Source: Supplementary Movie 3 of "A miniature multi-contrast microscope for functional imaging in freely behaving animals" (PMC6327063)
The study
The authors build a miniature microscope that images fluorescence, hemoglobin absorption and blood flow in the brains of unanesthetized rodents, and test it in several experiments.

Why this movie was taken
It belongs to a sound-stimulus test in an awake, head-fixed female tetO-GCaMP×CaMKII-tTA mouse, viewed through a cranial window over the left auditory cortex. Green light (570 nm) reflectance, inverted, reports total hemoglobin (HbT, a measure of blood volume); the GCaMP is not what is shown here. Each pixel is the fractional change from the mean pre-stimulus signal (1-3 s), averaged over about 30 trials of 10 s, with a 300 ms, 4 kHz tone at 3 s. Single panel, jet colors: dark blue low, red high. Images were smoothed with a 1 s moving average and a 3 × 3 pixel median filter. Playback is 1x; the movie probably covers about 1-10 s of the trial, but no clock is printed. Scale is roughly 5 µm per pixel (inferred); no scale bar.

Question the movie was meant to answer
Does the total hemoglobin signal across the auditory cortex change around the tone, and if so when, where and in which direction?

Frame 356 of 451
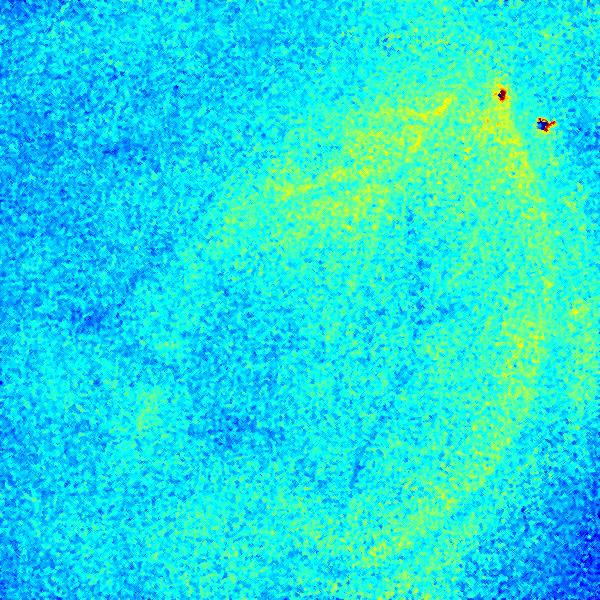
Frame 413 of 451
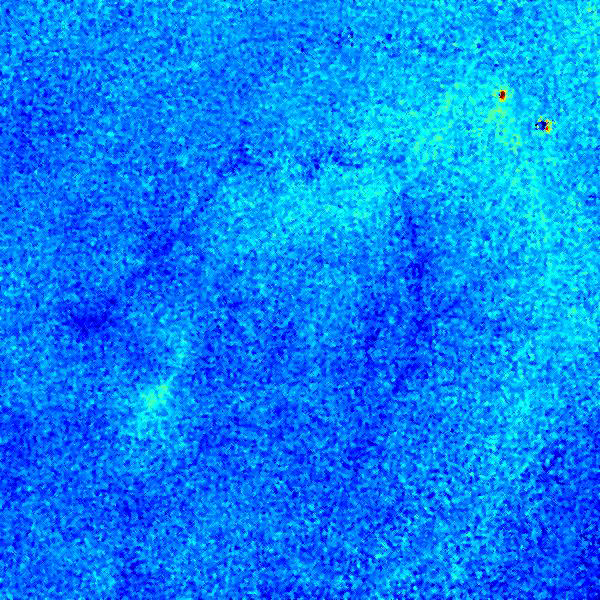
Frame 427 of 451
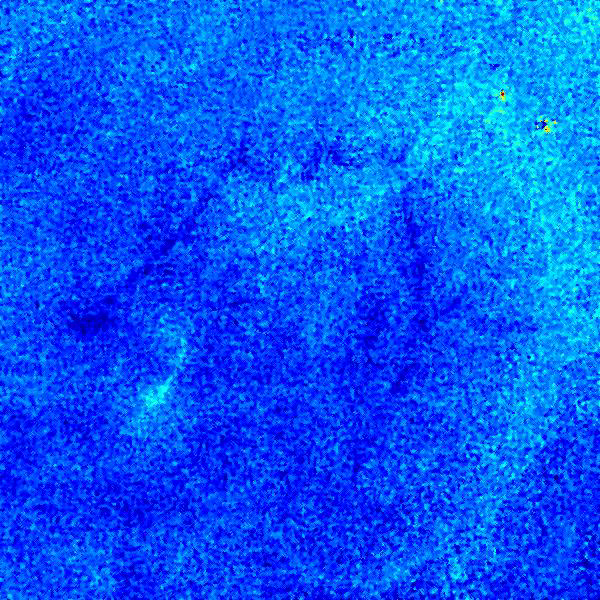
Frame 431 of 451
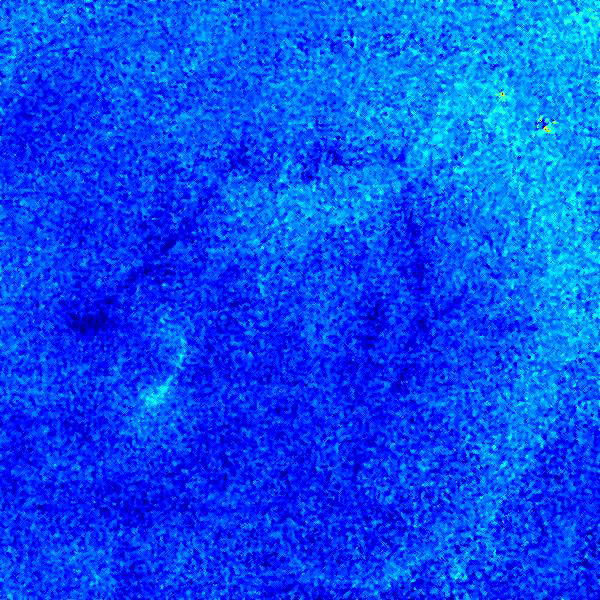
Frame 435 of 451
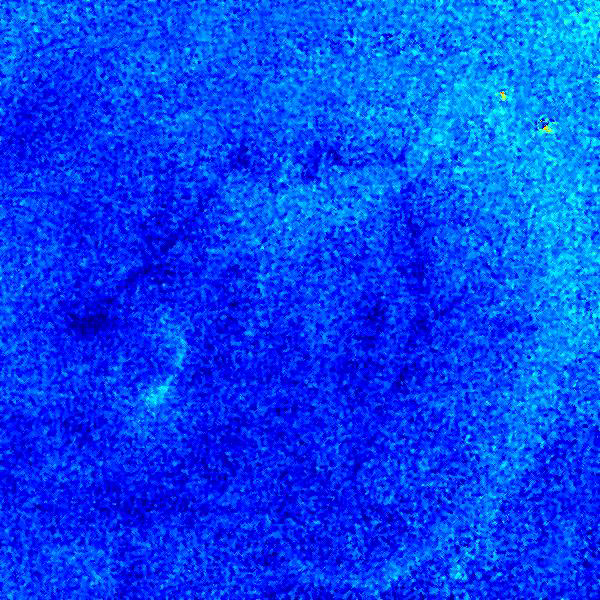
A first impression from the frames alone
The arteries that dilated after the tone later trace out as a negative image, and not all at once. Seen: thin low lines appear on the same courses that filled after the tone. The outer arm and the outlying branch's far end are faintly low by about frames 348-361. The winding artery becomes patchily low only by about 399-412. It was the strongest responder and the last main vessel to empty, so the order of undershoot resembles the order of recovery. Established: arteriolar constriction after functional dilation and post-stimulus undershoots are known elsewhere. Inference: a vessel-by-vessel delay favours an arterial rebound tied to each vessel's earlier dilation, on top of the window-wide fall. A single shared oscillation would not predict that order. Jitter, noise and ceiling clipping of the winding artery limit the timing.

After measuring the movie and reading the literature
Some arteries turn pale after dilating
After a tone swells the surface arteries of one mouse's hearing cortex, five of nine traced stretches later hold slightly less blood than the tissue beside them, four of them also in a separate recording run, but the claimed vessel-by-vessel order fails and a cause by the tone is untested.

What would decide this finding is missing: silent trials, single trials and diameters. Whether the tone causes the late dark arteries is therefore untested.

After the tone, surface arteries swell and peak about 2 s later. The first reader saw the same courses later turn dark, one after another. I traced nine stretches and compared each with tissue beside it. All nine dilate. Late, all nine are darker than their flanks in sign, but only five exceed their own shifted controls: winding, both left stretches, outer arm and side branch. Troughs are centred on the path in nine of nine, so sideways movement is unlikely.

The early part of the claim is a contrast effect. At frame 354 six of nine stretches are darker than tissue, but all nine are still above baseline. Tissue is in a second bump and eight of nine arteries gain less of it. Only later, mostly frames 388-429, do they fall below baseline, together with tissue.

The order does not stand. The winding artery does cross later by default, but its crossing moves from 319 to 373 with flank choice. It was neither last to half-recover nor the largest local responder. Recovery time does not predict depth over 44 bins; one of the peak-gain comparisons reached nominal p 0.019. Order does not clearly repeat between runs (rho 0.46, p 0.21).

In the GCaMP run, where blood absorbs light, arteries should look pale if emptied. Late, nine of nine are positive and five pass; four pass in both runs. The far left branch, strong in HbT, does not repeat, nor does the frame-354 phase (one of nine). CBF shows no arterial loss at the end, and dHb is uninformative. A neural contribution in GCaMP is possible for two stretches.

The main rival is ongoing fluctuation: five of nine stretches are already raised around tone onset, and epochs run back to back. I put a time-locked late arterial fall at 0.5 and per-vessel rebound timing at 0.05.

Dilation followed by constriction is known: Uhlirova and colleagues found it at about half of arteriole measurements, and blood-volume undershoots after brief whisker stimulation are reported. Left as new is a small auditory-cortex example. The paper plots the late fall in one region (Fig. 3c). Its images and maps stop by 7 s, and Fig. 4 shows positive coefficients only; Supplementary Fig. 4 shows CBF only. The arterial reversal is not described.

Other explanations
1. Ongoing fluctuation not locked to the tone (about 0.35). FOR: pooled contrast is 0.019 at frame 100, about two thirds of the late deficit in size, and 5 of 9 paths show it, though the 1 s average may mix in about 0.5 s after the tone. Authors describe a large resting CBF fluctuation; CBF rises at 9-10 s as HbT falls. AGAINST: 4 of 9 paths repeat late with the right sign in a separate run.

2. Tissue bump seen by contrast. Seen at frame 354: 9 of 9 cores are above baseline, and 8 of 9 gained less than their flank from 300 to 354 (all but the winding extension). It explains the early onset in the finding. It cannot explain the end, when 9 of 9 cores are below baseline, though flanks are too.

3. Motion or edges. Likely at the vein and winding extension. Unlikely elsewhere: troughs centred.

4. Rebound timed by each vessel's own dilation (first reader; 0.05). Over 44 bins, half-recovery against depth rho 0.11 (p 0.48) late and 0.00 at 385-400; peak gain against depth rho -0.24 (p 0.11) late and -0.35 (nominal p 0.019, bins not independent) at 385-400. Over 9 paths, peak against late depth rho -0.27 (p 0.49); crossing order HbT against GCaMP rho 0.46 (p 0.21), outer arm being last in GCaMP (393).

5. Neural signal mimicking pale arteries in GCaMP. Contrast follows flank fluorescence positively in 2 of 9 (inner 0.56, lower left 0.61) and weakly negatively in 7 of 9 (-0.12 to -0.37). So a simple neural copy is unlikely for the four repeating paths, but not excluded.

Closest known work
Nearest, PMC4933561 (Uhlirova 2016, passages opened): sensory stimulation dilates then constricts arterioles; about half of measurements at 866 locations constrict by more than 1%, minimum sought 3-13 s after onset. Same sequence, period and patchiness. Differs: two-photon diameters of diving arterioles and branches in somatosensory cortex. Left as new: only that traced surface vessels of auditory cortex show a matching blood-volume contrast (5 of 9 paths, one mouse), without diameters.

PMC12604857 (type-I nNOS ablation 2025, passages opened): blood volume undershoots 2-4 s after a brief whisker stimulus in control mice and not after ablation. Differs: not described per artery in the passages read.

PMC13138759 (vasodynamics model 2026, passages opened): delayed myogenic adjustment gives a post-stimulus diameter undershoot. Model.

Not opened, abstract openings seen only: PMC7410342 (nitric oxide model), PMC11023696 (vessel shadows in fluorescence), PMC7481125 (early retrograde pial dilation).

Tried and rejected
Whole-template correlation as sole evidence: it includes vein and window edges and went to -0.15 before the tone.

Per-artery null by rotated copies: only 3 fitted the outer arm; replaced by shifted copies, 28-175 per path. That cut the claim from all arteries to 5 of 9. Shifted copies overlap one another, so z values are descriptive.

Ceiling clipping as cause of the order: too few pixels, only near the peak.

Order by recovery: no support.

CBF and dHb as tests: arteries stand out at the CBF peak in 6 of 9 paths (z above 2) but in dHb in 0 of 9, so the dHb null result is uninformative.

Singular value decomposition: first component 93%, second 4%; the response peak dominates, so it does not settle the late phase.

